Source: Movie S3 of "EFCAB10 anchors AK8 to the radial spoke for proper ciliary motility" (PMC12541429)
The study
The authors make mice lacking EFCAB10 or the adenylate kinase AK8 and examine the animals, their motile cilia and the cilia of cultured cells to learn what each protein does. Where AK8 sits in vertebrate motile cilia was disputed.

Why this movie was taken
It is part of the description of Ak8 knockout mice. It shows live cultured mouse ependymal cells (mEPCs), grown from newborn mouse brain and made multiciliated by serum withdrawal. Cilia are stained with SiR-tubulin, a live microtubule dye, shown in white on black. Left panel: Ak8+/+ (wild type). Right panel: Ak8-/- (knockout), label in red. Coloured dots and lines are added to the images; the matching figure says trajectories of five cilia per cell are drawn, so each colour probably follows one cilium. The movie plays at 5 frames per second; the real frame interval and scale are not stated, and no clock or scale bar is seen in the first and last frames.

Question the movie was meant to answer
How do the cilia move in cells with and without AK8, and is there any difference in movement pattern or beat frequency?

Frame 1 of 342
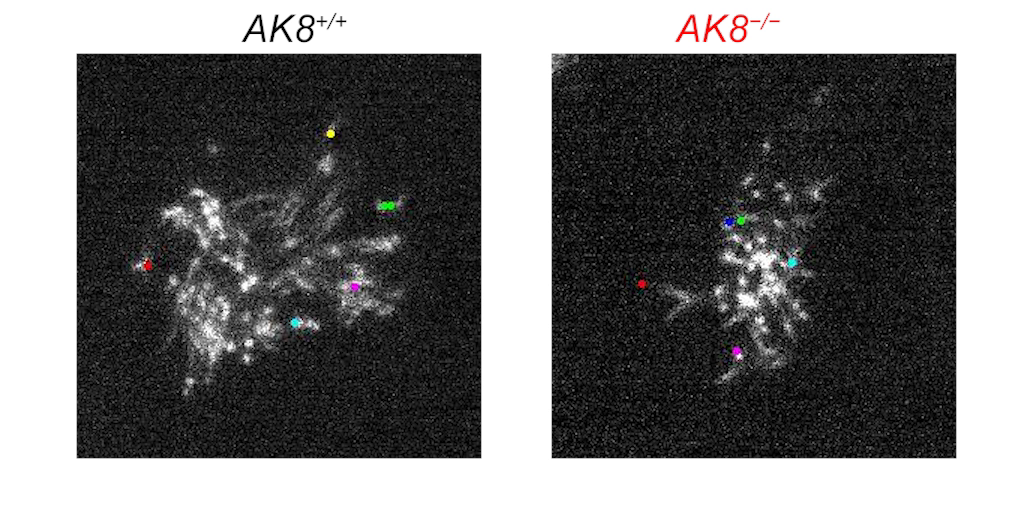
Each panel shows the ciliary tuft of one ependymal cell, the cell type that lines the brain ventricles and helps move cerebrospinal fluid. SiR-tubulin marks the microtubules of each axoneme, which in motile cilia is typically nine outer doublets around a central pair. Dynein arms on the doublets hydrolyse ATP to slide neighbouring doublets, and structural links turn that sliding into bending, so a cilium sweeps back and forth many times a second. Adenylate kinases interconvert two ADP with ATP and AMP, so AK8 could in principle recycle dynein's ADP along the shaft, far from the mitochondria. The experiment asks whether beating changes when AK8 is absent.

Both cells have built many cilia, so losing AK8 has not blocked ciliogenesis in this knockout cell. The wild-type cilia splay outward as streaks, while the knockout tuft is more compact and dotted, with a few shafts projecting from its edge. The dots are probably cilia pointing toward the viewer or crossing the focal plane, so the difference may reflect tilt, beat phase or variation between cells rather than genotype. Five cilia per cell are marked for tracking, but a single frame cannot yet show whether any of them is beating.

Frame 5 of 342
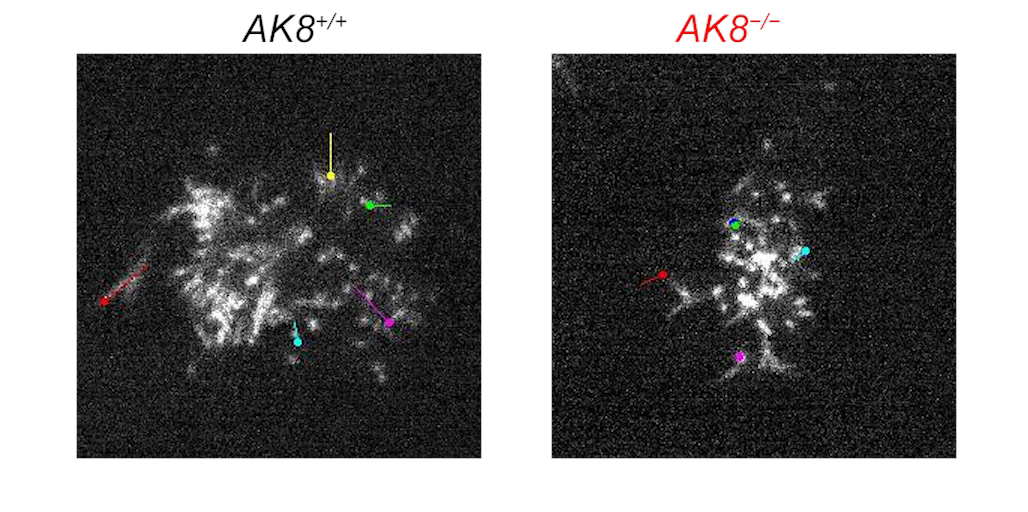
Dynein is driving large bends in the wild-type cilia. Three of the five tracked cilia have swept long paths within four frames, the other two shorter ones, and the surrounding tuft has rearranged from splayed streaks into a different mix of streaks and spots. The five sweeps point in different directions, so these cilia are not all moving together at this moment. In culture, without sustained flow, ependymal beat axes are often poorly aligned, which could explain this, though differences in beat phase would look similar.

The knockout cilia move too, so AK8 is not strictly required for dynein-driven motion, but their displacements are smaller. Two cilia shift modestly and three barely move, while much of the dotted pattern persists. That persistence makes beat phase a weaker explanation for the compact tuft. The short paths could reflect smaller amplitude, slower beating, cilia caught near reversal, or sweeps partly out of the focal plane. Frequency cannot be judged before complete cycles appear.

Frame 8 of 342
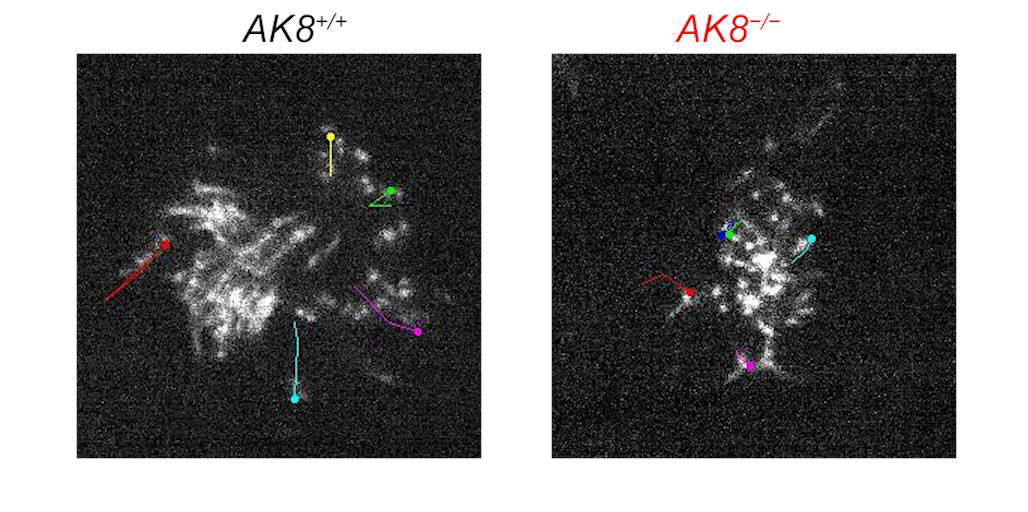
Dynein-driven bending has reversed in three wild-type cilia, as expected if activity switches between doublets on opposite sides of the axoneme. One comes back almost to its start, another returns past its first tracked position, and the third comes back along an angled path. The other two are still sweeping outward, so neighbours are at different phases of the beat. Each recorded image is shown for three or four frames, so only three moments have been sampled. That is enough to show reversal but too few to give a period.

In the knockout, the cilia that barely moved before have now shifted, which weakens the idea that they were nearly immobile; slow phases or reversals probably contributed to their short paths. The cilium standing apart from the tuft makes a longer, bent sweep, and a faint long shaft appears beyond the tuft, so sizeable motion is possible without AK8. Most tracked paths remain shorter than in wild type, and none shows a clear full return yet, so slower beating cannot be separated from smaller or tilted strokes.

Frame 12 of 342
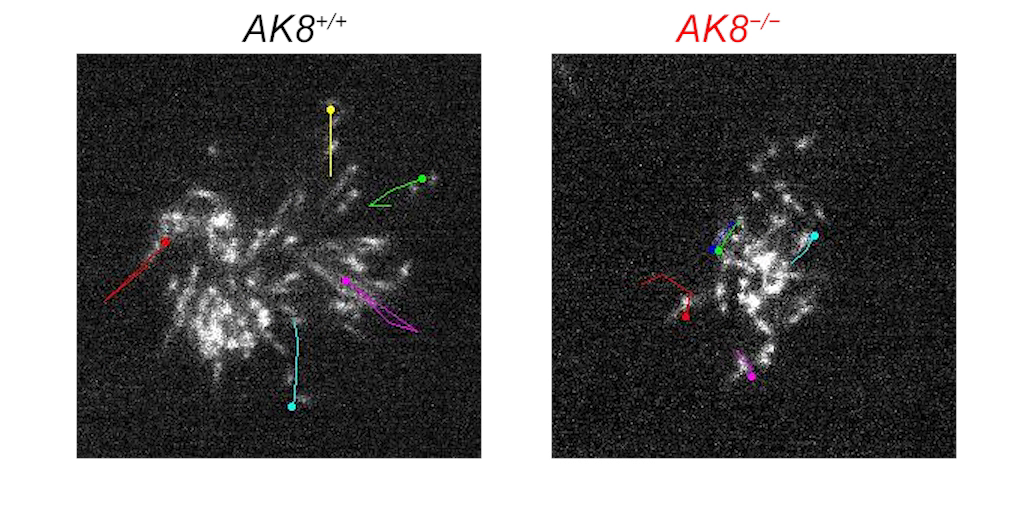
Dynein has now driven one of the wild-type cilia that was still sweeping outward through its reversal. It has travelled all the way back, slightly past its first tracked position. Its outward path bends while its return is drawn straight, but the return was caught in a single image step, so this cannot show distinct effective and recovery strokes. Another cilium continues outward and a third extends further than before, while two sit close to their earlier positions. Those two may be pausing near a reversal, or may have moved away and come back along the same line. The wild-type tuft has again exchanged streaks for spots as shafts change tilt.

In the knockout, two adjacent cilia shift together in the same direction, suggesting similar beat axes and phases locally. The cilium with the longest path turns a corner rather than retracing its route. No knockout track shows a clear full return after three image steps, while one wild-type cilium has already gone out and back. This is compatible with slower beating, but the short, overlapping paths could hide small cycles.

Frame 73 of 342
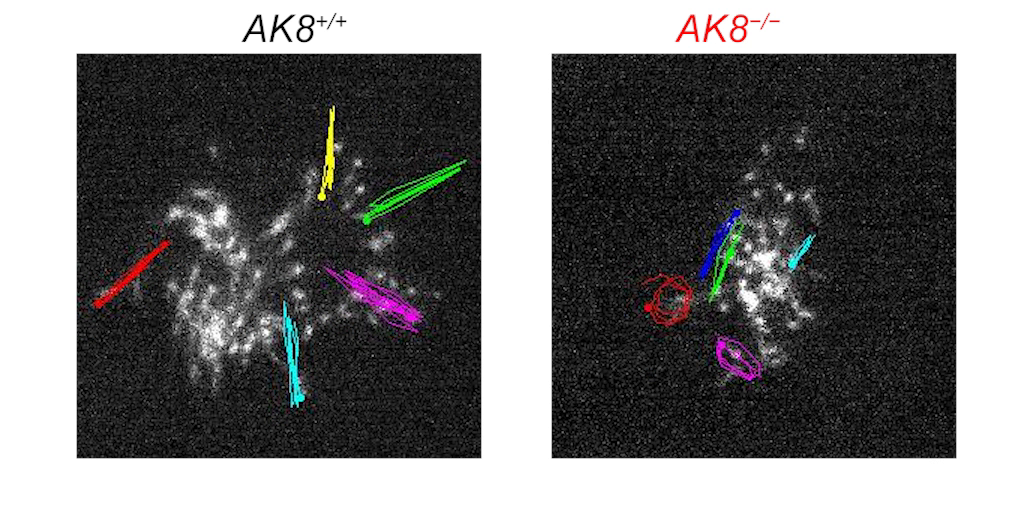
All five wild-type cilia have kept beating over several cycles along steady, nearly planar axes, shown by the narrow bands of their accumulated tracks. Three knockout cilia also oscillate back and forth. Two of these swings are nearly as long as the shortest wild-type one, and the third is about half that length. The other two trace loops, one round and one elongated, so their shafts are rotating, both clockwise as viewed. The corner noted at frame 12 was the start of one such loop. In other work, losing the central pair or radial spoke heads makes mouse ependymal cilia rotate (PMC8490363, PMC7147805), and AK8 has been placed in the stalk of a radial spoke (PMC10774353). AK8 loss may disturb the same control of the beat plane, though tilt could alter the projected shape.

All five tracked knockout cilia also beat slowly: each cycle takes about 22-26 frames, whether the cilium swings or rotates, against about 13-17 frames in wild type. If the panels share an image interval, this supports slower beating across both modes. Rotation alone need not slow a cilium, since cilia without a central pair rotate at a similar frequency to controls (PMC8490363). Altered dynein regulation or reduced local ATP supply could contribute, and one cell per genotype cannot separate them.

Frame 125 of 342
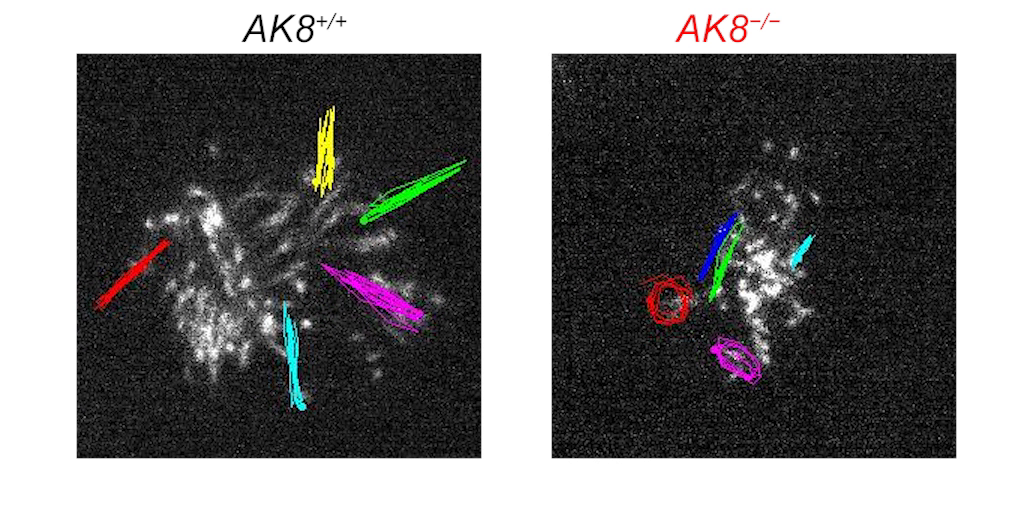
Both cells have settled into stable beat patterns. After dozens more frames, the wild-type cilia still retrace their long, narrow paths. One band has widened sideways, but it remains far longer than wide, so this is probably slight variation between strokes or a small shift of the cell. Near frame 118 the wild-type cell's largest group of cilia lies over as a fan of streaks. By frame 125 that group is mostly spots and short streaks, while long curved shafts lie over on the opposite side of the tuft. Many cilia therefore tilt together within a group, but the groups take turns rather than the whole cell bending at once.

Without AK8, the same two cilia keep circling on loops of nearly unchanged size and position, which makes a passing disturbance by flow or neighbours less likely. The other three still oscillate, and the tuft's core stays mostly spotted. Amplitude does not visibly run down, arguing against progressive ATP exhaustion, though a steady local shortage or altered dynein control remains possible. Rotation should drive less directional fluid flow than a planar, asymmetric stroke; rotating ependymal cilia without a central pair failed to move beads directionally (PMC8490363), but flow is not measured here.

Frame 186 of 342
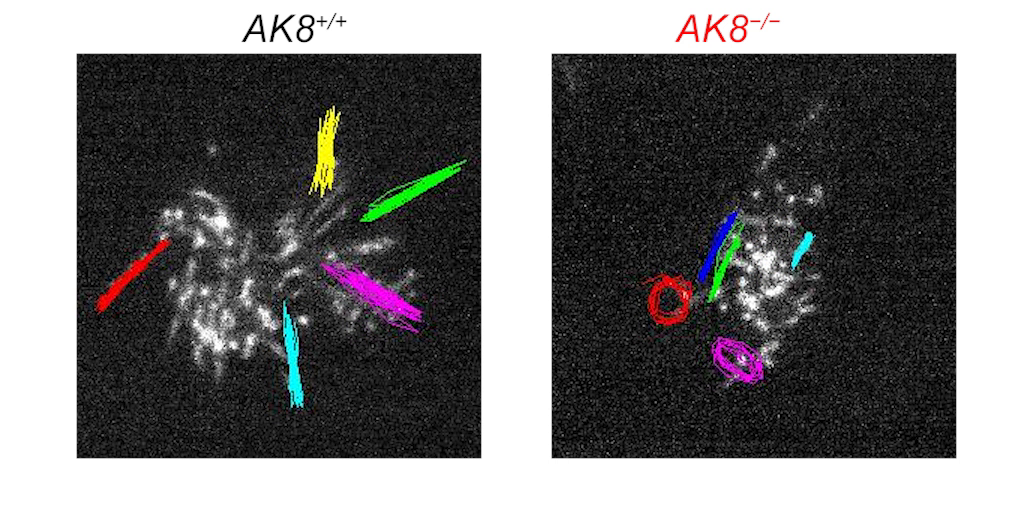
Both cells hold the beat patterns they had at frame 125. The wild-type tracks fill in with almost no lengthening or rotation, so dynein switching still returns each cilium along nearly the same axis. The tuft's largest group of shafts starts mostly as spots, lies over as a fan of long, aligned streaks, then becomes spotted again within about a dozen frames, close to one full cycle of this group. These neighbours therefore bend nearly in phase, probably through hydrodynamic coupling, although the tracked cilia at the edges point in different directions.

Without AK8, two cilia stay on their loops and three on their back-and-forth paths, while the spotted core never opens into such a fan. The core is not still: its spots shift with the same slow rhythm as the tracked cilia, so the slowing extends to cilia nobody marked, and poorer agreement in phase between neighbours could also keep a fan from forming. An untracked shaft at the tuft's edge extends near the start and end of this stretch, about 13 frames apart. This edge varies mainly over about 25 frames, so the shaft may be visible twice per slow cycle, or two cilia may take turns. Each cycle is sampled by only about four images in wild type and seven in the knockout.

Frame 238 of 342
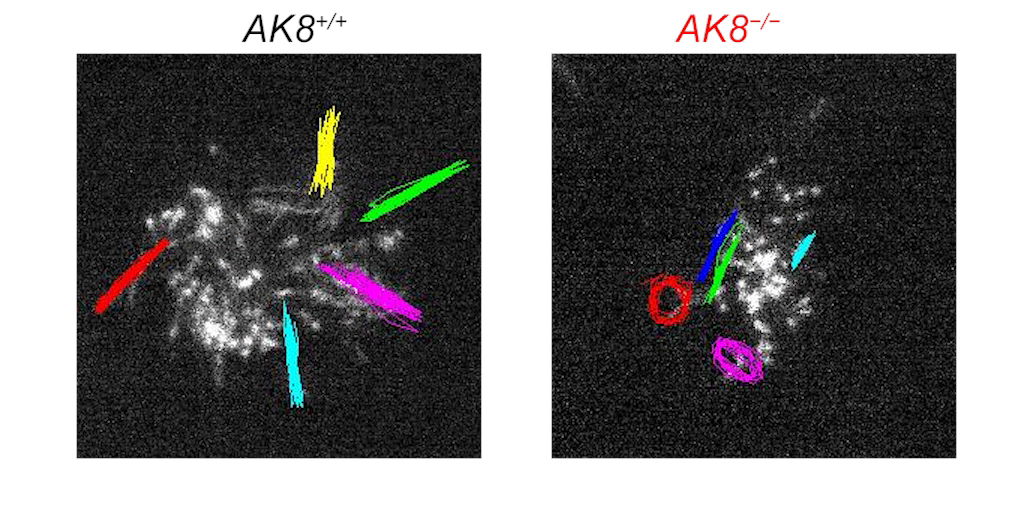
Both beat patterns persist: after many more cycles, the wild-type tracks remain long and narrow, while the knockout cell keeps its two loops and three back-and-forth paths. The cilia of each cell also keep changing the tuft by as much as they did at the start, so continued dynein activity at undiminished amplitude argues against fatigue in either cell during this recording.

The wild-type tuft contains at least two groups of cilia in different phases. When the larger group lies over as aligned streaks, cilia on the opposite side appear mostly as spots; when the larger group becomes spotted again, long curved shafts appear on that opposite side. Both groups repeat about every 12-13 frames, so they keep a shared rhythm while lying over at different moments. Differences in basal body orientation could set the offset, and hydrodynamic coupling could hold it.

Without AK8, the core stays spotted while the faint shaft at its edge extends again. Conical rotation at nearly constant tilt would keep shafts looking like spots, but so would small strokes, and the core cilia are not tracked.

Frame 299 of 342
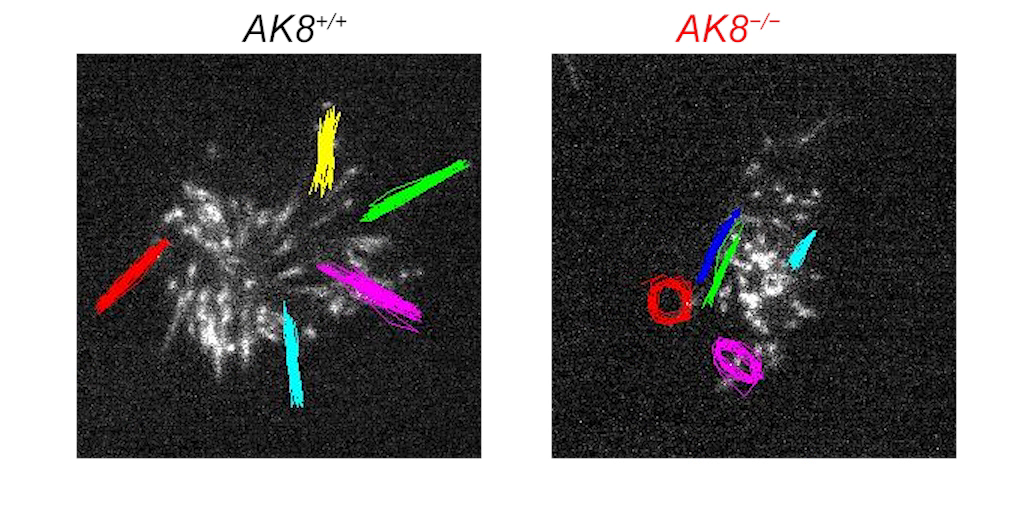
Both cells keep their established beat patterns. The wild-type tracks neither lengthen nor rotate, and the knockout cell keeps its two loops and three back-and-forth paths. One circling knockout cilium has made a single excursion beyond its usual loop, by about a quarter of the loop's length, before returning to it, and one swinging cilium once reaches slightly past its usual turning point. Dynein can probably still drive them that far; stroke-to-stroke variation, a push from a neighbour or a tracking slip could explain such single events.

In the wild-type tuft, the largest group lies over as parallel streaks while cilia opposite are mostly spots; a few frames later it lies over the other way while the opposite shafts splay outward too. These are probably the two ends of the larger group's stroke within one cycle, and a similar pair of arrangements was seen around frames 118-125. The offset between the groups therefore wanders but does not drift away, as expected if they are coupled. Cilia at the far edge repeat more slowly than the main group and keep slipping out of step with it, so the coupling does not hold the whole cell.

Without AK8, the core remains spotted, and the shaft at its edge extends again.

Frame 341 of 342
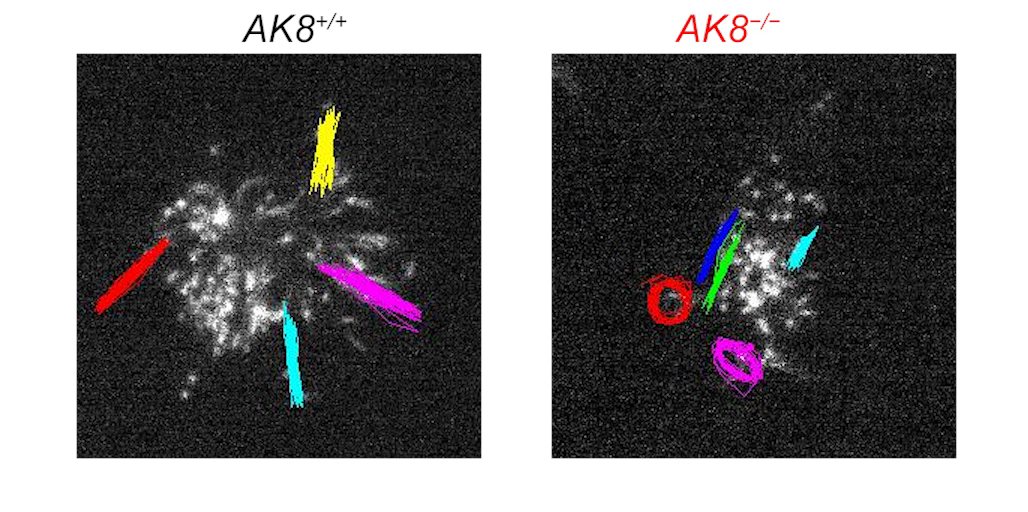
Dynein-driven beating continues in both cells to the end. The wild-type cell's largest group of cilia passes from spots to short streaks, back to spots, then to longer streaks in a somewhat different direction and to spots again within about a dozen frames. Since this group's rhythm repeats every 12-13 frames, this is probably one beat, with the cilia lying over at each end of the stroke and standing more upright between, unless the beat is much faster than the images can follow. As this group becomes spotted at the end, curved shafts reappear on the opposite side, so the two groups keep their offset. One wild-type track disappears, which reflects the end of tracking rather than a cilium stopping.

Without AK8, the core stays spotted, the edge shaft comes and goes, and the two loops and three swings persist; the shortest swing reaches slightly further than before near frame 320. AK8 is therefore dispensable for sustained motility in this cell, but its absence accompanies some rotation, generally shorter tracked paths and cycles that take up to about twice as many frames. Whether this slowing holds in real time, and whether ATP recycling or dynein control is responsible, needs timed measurements across many cells.

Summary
Ependymal cells move cerebrospinal fluid with motile cilia, in which dynein slides microtubule doublets and structural links turn sliding into bending. Wild-type cilia were sweeping by frame 5, and several had reversed by frames 8-12. By frame 73 their tracks formed long, narrow bands that persisted until tracking ended, while groups of neighbours lay over and stood up together. The file holds 100 distinct images, each shown for three or four frames. The main wild-type group repeats about every 12-13 frames, or less than four images, and the tracked wild-type cilia every 13-17 frames.

The AK8 knockout cell also built and moved many cilia. By frame 73, two tracked cilia circled clockwise and three swung back and forth, and these patterns persisted to frame 341 with no loss of amplitude. All five repeat about every 22-26 frames, and the untracked core varies at about 25. Two swings are nearly as long as the shortest wild-type one; the third and the loops are about half that size. The core stayed mostly spotted.

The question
The movie answers it for these two cells. Movement pattern differs: all five tracked wild-type cilia swing in narrow bands (frames 73, 125, 238), whereas two of five knockout cilia rotate and three swing, generally over shorter paths. AK8 is therefore not required for sustained motility, but its absence accompanies an altered pattern.

Frequency also appears to differ. The five tracked knockout cilia take longer per cycle than any of the five wild-type ones, and the main groups differ about twofold. This assumes equal image intervals in the two panels and no aliasing, which is a real risk with four images per wild-type cycle. No absolute rate is available, and one cell per genotype cannot establish a genotype effect.

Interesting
1. Rotating and swinging cilia coexist in one knockout cell (frames 125-341). In the companion movie, all five tracked cilia of an EFCAB10 knockout cell circle, so AK8 loss may weaken beat-plane control less completely; tilt could also make similar strokes look different. Human airway cilia lacking AK8 also rotate in some fields, with normal ultrastructure (PMC13519318), and AK8 has been placed in a radial spoke stalk (PMC10774353). I am confident of the coexistence, not the cause. Faster three-dimensional imaging, tomography of the spokes and AK8 rescue could test it.

2. Swinging and rotating knockout cilia are slowed alike. Cilia that rotate for lack of a central pair keep a similar frequency to controls (PMC8490363), so slowing may be a separate effect, perhaps of ATP supply or dynein regulation. I am fairly sure of the frame counts, less of the real rates. Timed imaging of many cells, and demembranated cilia given fixed ATP and ADP, could separate these.

3. Two wild-type groups keep a shared rhythm with a wandering but bounded offset, whereas cilia at the far edge beat more slowly and drift out of step. The knockout core shows less shared phase. Hydrodynamic coupling that holds only close, similar cilia is plausible; sparse sampling could contribute. My confidence is moderate. High-speed imaging at different medium viscosities could test it.

